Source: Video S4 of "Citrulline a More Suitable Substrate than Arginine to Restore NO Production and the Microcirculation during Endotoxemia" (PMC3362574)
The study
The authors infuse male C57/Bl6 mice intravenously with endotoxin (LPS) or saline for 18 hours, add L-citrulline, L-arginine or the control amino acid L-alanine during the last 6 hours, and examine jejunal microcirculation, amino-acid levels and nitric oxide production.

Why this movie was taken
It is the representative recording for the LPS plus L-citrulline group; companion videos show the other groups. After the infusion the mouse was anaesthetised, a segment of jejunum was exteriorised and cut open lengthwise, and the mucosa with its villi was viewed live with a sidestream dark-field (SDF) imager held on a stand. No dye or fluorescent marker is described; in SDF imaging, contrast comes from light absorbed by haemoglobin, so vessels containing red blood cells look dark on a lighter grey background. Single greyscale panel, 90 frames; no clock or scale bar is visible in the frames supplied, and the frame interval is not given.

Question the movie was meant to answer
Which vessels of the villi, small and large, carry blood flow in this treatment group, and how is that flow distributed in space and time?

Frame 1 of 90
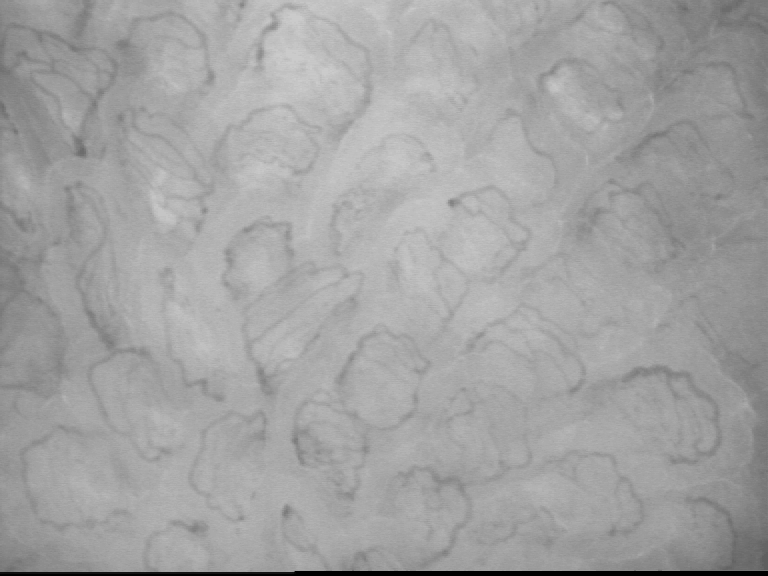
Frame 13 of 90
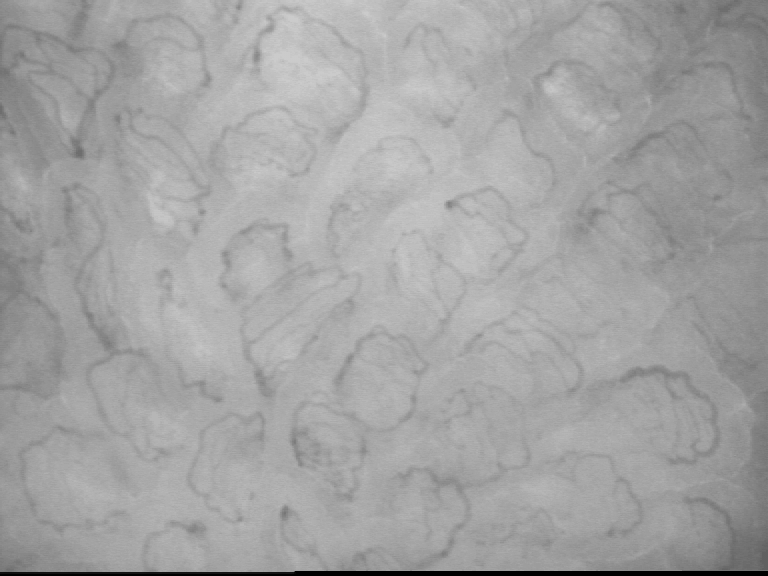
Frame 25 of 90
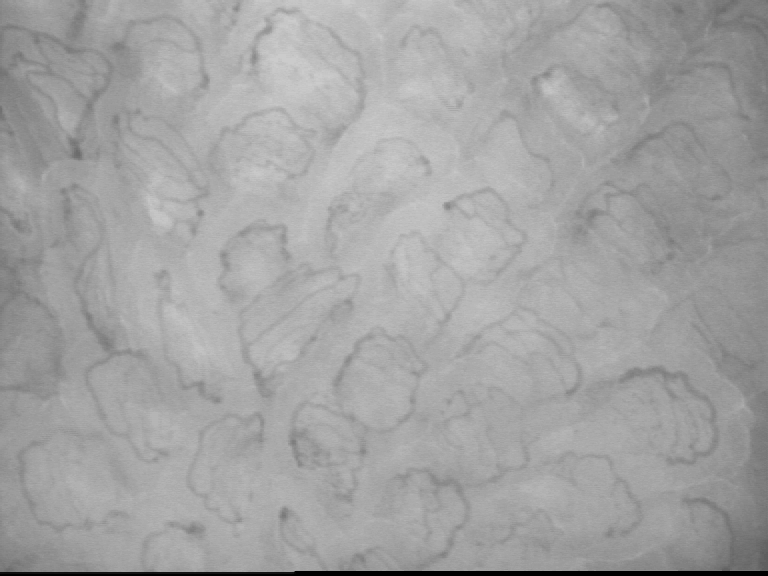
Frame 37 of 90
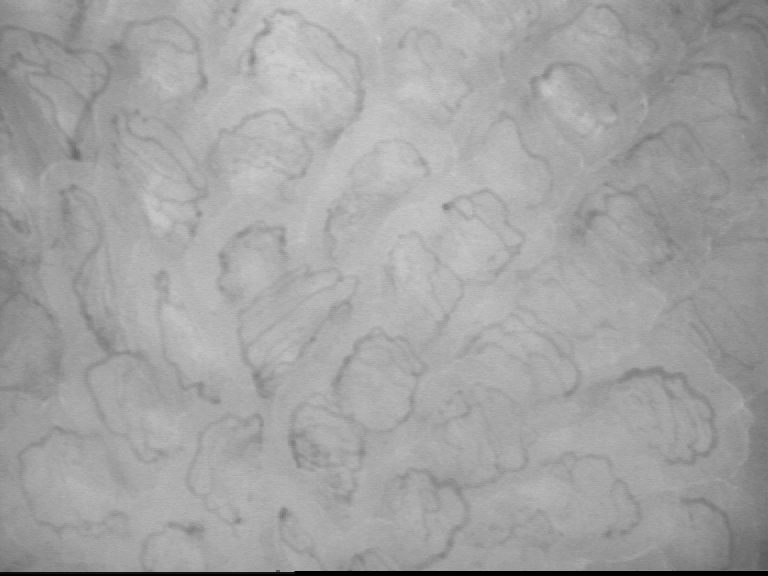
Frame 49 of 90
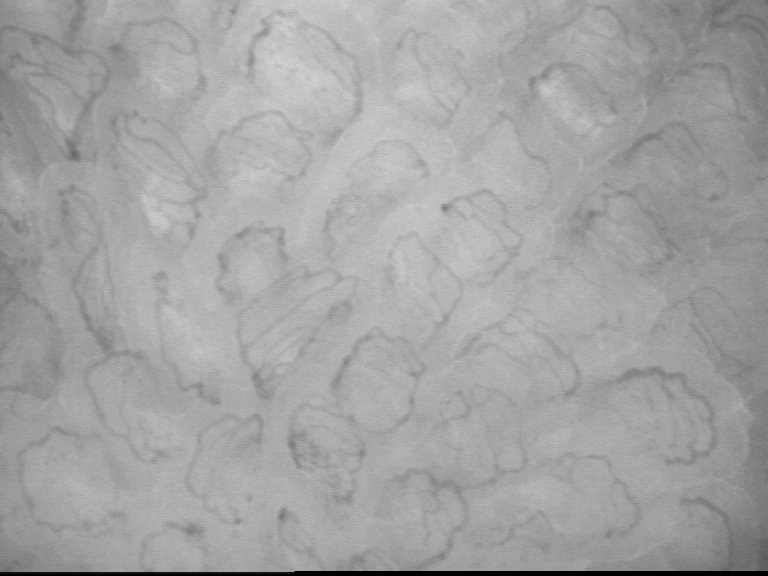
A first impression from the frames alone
One capillary empties and refills at a nearly regular interval of about 20-23 frames. Seen: pale phases of the same capillary begin at about frames 16, 39, 59 and 82, and it also starts the movie barely filled. The three complete intervals are about 23, 20 and 23 frames, although the pale phases last unequal times (roughly 5-12 frames). The notes call this intermittent, but the onsets look more regular than random splitting of red cells would predict. Inference: an oscillating branch upstream, a breathing-linked pressure change or fast arteriolar tone could gate red-cell entry. The frame interval is not given, so the period cannot be assigned to any physiological rhythm. Four onsets are too few to prove periodicity.

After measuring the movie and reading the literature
One gut capillary empties irregularly at a fork
In one villus a capillary really does lose and regain its red blood cells several times, but the timing is not a proven rhythm; some gaps come down the feeding vessel and, more often than not, the neighbouring branch fills when this one empties.

The claimed rhythm is not established, and the decisive test, a longer recording with breathing and arteriole diameter, cannot be run here. The emptying itself is real.

After removing drift and slow deformation, one small villus shows a descending capillary whose lower part falls from a contrast of about 5-6 to about zero in four phases, near frames 20, 45, 66 and 89. In 4 of 4 the pale front travels down the vessel at 12-20 pixels per frame, as moving plasma should. Tissue strips show no matching dips. An automatic scan finds no other site in the movie with three or more blank phases.

The even spacing depends on what is counted. The upper capillary has seven minima with intervals of 6, 6, 4, 8, 20 and 23 frames. The feeding vessel has five strong gaps, two of which (26 and 32) fall inside the first supposed cycle. Only one of four red-noise tests on the capillary traces passes.

What gates the capillary? Four of seven minima follow a strong feeder gap by 2-3 frames, more than chance (p=0.011), so upstream supply accounts for part. The vessel also forks at the villus tip, and the right branch fills at five of seven minima; at 24 and 34 it does not. Around frames 42-46 the feeder and right branch are full while this capillary is nearly empty; at 47-60 filling shifts back. The branches are anticorrelated (r=-0.60). My control showed that this number is inflated: filtered tissue beside the branches also correlates. On raw intensity it is -0.46, and after removing tissue signals and slow trend -0.40 (p=0.0085). Uneven red-cell partition at the fork is therefore the best explanation, but inferred; cells and velocities are not resolved.

Breathing is unlikely, since tissue motion peaks near 15 frames and no other villus follows, but it was not recorded. Arteriolar tone could contribute to the feeder gaps and is untested.

In the other movies, the spacing was shown in 0 of 3 measured; irregular recurrent emptying appeared in one capillary of the LPS-arginine movie, and absence in controls is not established.

The source paper scores intermittent flow and counts perfused vessels, with no timing of single capillaries. Negatively correlated daughter capillaries are already described in mouse cortex (PMC6750893). What remains is one villus example of a known behaviour, with no tested link to citrulline or endotoxin.

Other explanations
1. Breathing-linked pressure, about 5%. For: at an assumed 25 frames/s (not given), 20-23 frames would be 0.8-0.9 s, possible under deep anaesthesia. Against: residual tissue motion, only 0.04-0.05 px, peaks near 15 frames; no other villus follows. Breathing was not recorded.

2. Rhythmic tone of the villus arteriole, about 10%. For: 4 of 7 minima follow feeder gaps. Against: extra gaps at 26 and 32, and low capillary filling at 42-46 with the feeder full. Arteriole calibre is not visible, so untested.

3. Self-sustained local oscillation, about 10%. For: branches anticorrelated. Against: periodicity fails in 3 of 4 red-noise tests on the two capillary traces.

4. Leucocyte or aggregate plug, about 5%. For: a dark slug moves slowly down the capillary at frames 19-25. Against: pale fronts move freely; no stationary body seen.

5. Drift, focus, brightness or duplicate frames, about 5%. Against: fronts travel along the vessel, no duplicate frames, detrended brightness sd 0.24. It remains possible for part of the branch anticorrelation.

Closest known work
Nearest opened: PMC6750893 (passages), mouse cortex in vivo and simulation. It says outflow velocities in the daughters of a diverging capillary fork can be negatively correlated, as a direct consequence of alternating red-cell distribution. Same: reciprocal branches. Left as new: an example in an intestinal villus, seen as emptying and filling, in one LPS-plus-citrulline mouse; no new mechanism.

PMC9270315 (passages): model of self-sustained network oscillations; cites Kimura 1996 (in vivo), Forouzan 2012 (in vitro) and Kiani 1994, which I did not open. Differs: sustained rhythm, not shown here.

PMC13351919 (passages): lingering at bifurcations creates intermittent voids and alters partition, in vivo. Differs: single cells resolved.

PMC3224481 (abstract only): sepsis gives intermittent-flow capillaries beside well-perfused ones. No fork-level timing in the abstract.

PMC12472017 (abstract only): vasomotion frequencies by SDF in mouse sublingual vessels; different organ.

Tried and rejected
- Rigid registration left several pixels of error at the feeder, so first traces were replaced.
- Shared rhythm with other villi: not found.
- First blanking survey flagged 6-44% of vessel pixels because of drift; discarded.
- Second survey did not report the known capillary; its null was discarded. The third finds it in 2 segments, the only site in the main movie with three or more blank phases; but 8 other segments in this villus were not flagged.
- Tissue control for reciprocity came out partly against: filtered strips also correlate. Repeated on raw data, the effect is smaller but persists.
- Red-cell conservation between branches: output cut off, not used.
- Lower right branch: slanting streaks may be slow slugs or residual deformation; not interpreted.

